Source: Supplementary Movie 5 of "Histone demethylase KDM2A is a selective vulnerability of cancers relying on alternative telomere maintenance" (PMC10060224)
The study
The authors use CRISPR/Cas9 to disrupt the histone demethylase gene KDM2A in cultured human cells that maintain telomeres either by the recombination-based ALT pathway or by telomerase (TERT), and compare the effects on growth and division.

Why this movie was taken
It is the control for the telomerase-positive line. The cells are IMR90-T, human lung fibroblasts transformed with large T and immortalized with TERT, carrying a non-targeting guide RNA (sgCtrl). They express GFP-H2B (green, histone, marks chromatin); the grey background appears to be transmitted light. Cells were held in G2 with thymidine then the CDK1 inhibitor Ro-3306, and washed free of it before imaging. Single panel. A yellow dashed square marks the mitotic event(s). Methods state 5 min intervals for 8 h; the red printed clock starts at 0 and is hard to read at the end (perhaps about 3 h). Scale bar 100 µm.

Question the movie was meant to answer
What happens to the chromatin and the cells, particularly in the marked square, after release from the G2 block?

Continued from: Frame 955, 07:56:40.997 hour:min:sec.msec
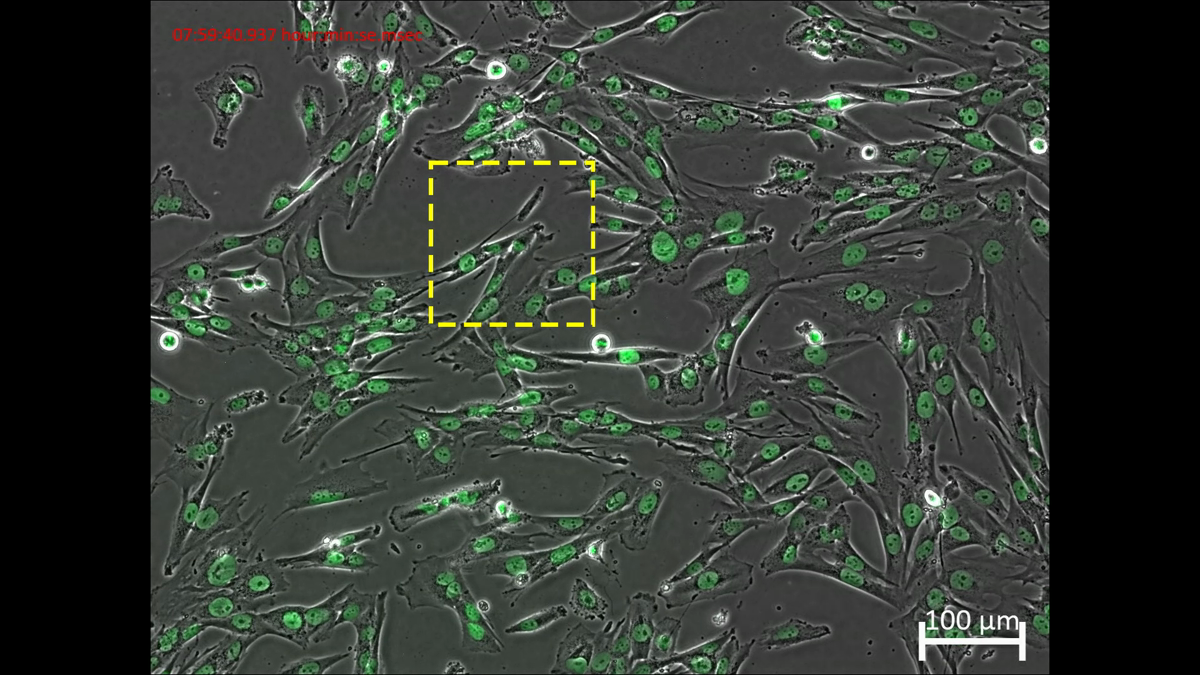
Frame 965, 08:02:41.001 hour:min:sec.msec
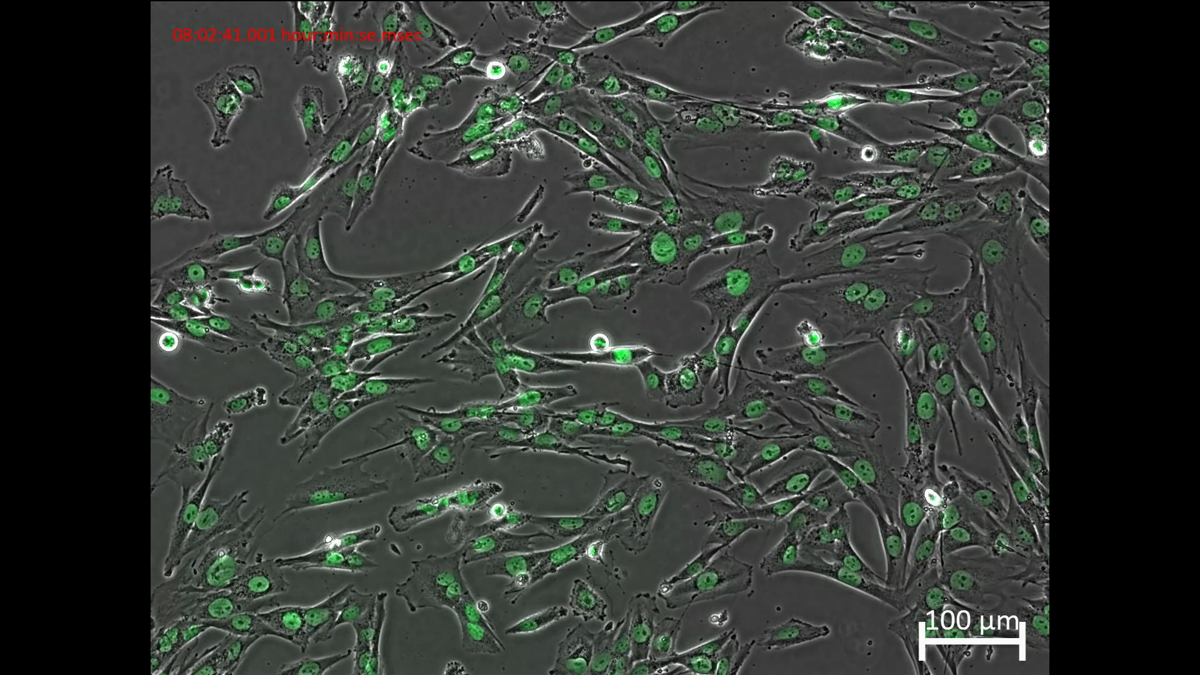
Little changes in this single three-minute step of the printed clock, just past eight hours. The culture remains largely in interphase with a few late mitoses. The clearest activity is just below where the marked square was, where a spindle cell with intense H2B draws in one end and leaves a thin thread, probably a retraction fibre. Its nucleus shifts slightly the opposite way, so actomyosin is probably pulling the body from a released adhesion. Its H2B has been nearly twice as bright as that of typical neighbours for over four hours without the cell rounding, so the brightness more likely reflects high GFP-H2B expression or a thick, narrow nucleus than mitotic entry, and ordinary tail retraction fits best.

The small sphere beside it holds H2B as a short oblique bar and does not split, which favours metaphase over mere loose attachment. In the lower centre, an irregular bright cell becomes rounder with compact H2B, from mitotic rounding or lost adhesion. The left- and right-edge spheres remain unsplit.

The daughters in the square, whose outline has now gone, stay spread with oval nuclei, so their return to interphase-like form appears stable. The outcome of the remaining stragglers is unresolved.

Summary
These telomerase-positive fibroblasts, with KDM2A intact, enter mitosis as CDK1 recovers from Ro-3306. Known CDK1 activity condenses chromatin and supports rounding; spindle attachment then satisfies the checkpoint, APC/C triggers separase, and falling CDK1 activity permits cytokinesis and re-adhesion. GFP-H2B shows the chromatin part of this sequence. At least one cell already held a probable plate when imaging began, and another went from spread interphase to metaphase in about half an hour. Other compact cells re-spread by about 24 min and had probably been only weakly attached. The first cleavage I found came at about 54 min, near the right edge. Both stacked cells in the marked square divided at about 1 h 12 min; their daughters stayed round or blebbed for about an hour, then flattened from roughly 2 h 15 min to 2 h 45 min and had oval, interphase-like nuclei by 3 h 45 min. Elsewhere, division was asynchronous: some cells rounded, aligned chromosomes and cleaved in under an hour, whereas others stayed round for hours. One straggler with a long-held plate blebbed from about 4 h 30 min and probably died, and two round cells apparently fused before a late, irregular division. By 8 h most cells were spread, with a few unresolved.

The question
After release, chromatin in the marked square compacts, aligns into a plate in the lower stacked cell (by about 36 min), and separates there into two parallel bars as the cell furrows; both stacked cells are two by 01:14:40. The daughters re-adhere and their chromatin becomes interphase-like (02:44:41 to 03:44:40). No bridge or lagging mass is visible, but small defects would be missed at this resolution and interval. The movie clearly answers whether control cells can complete mitosis, but only partly how reliably: the upper cell's plate was never seen edge-on, timing varies, and a minority stalled or probably died. It cannot show what KDM2A loss does without its matching knockout movie.

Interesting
First, some cells were delayed in mitosis for hours, while late entrants finished promptly. One large cell above and to the right of the square held a visible plate from about 30 min to 3 h 9 min and then divided, so at least that delay was true metaphase and not early loose attachment. Prolonged checkpoint arrest after Ro-3306 could explain it. I am confident in the difference, not its cause. Tracking cyclin B1 and tubulin, with and without an MPS1 inhibitor, would separate these.

Second, newly divided daughters commonly bleb before spreading, and cells in the square recovered more slowly than those of a late entrant. Prior attachment might set recovery speed. The blebbing is clear; the adhesion link is a guess from few cells. Varying fibronectin while imaging paxillin and myosin would test it.

Third, the cell with the oversized nucleus, and an apparently binucleate cell right of centre, remain interphase-like throughout, and two rounded cells at the left merged into one larger sphere between about 5 h 20 min and 5 h 45 min. Fusion is one way such large or double nuclei could arise in cells lacking p53 function. The persistence is fairly certain and the merging well supported; ploidy and any link are not. DNA content, FUCCI, a membrane marker and longer imaging would distinguish these.

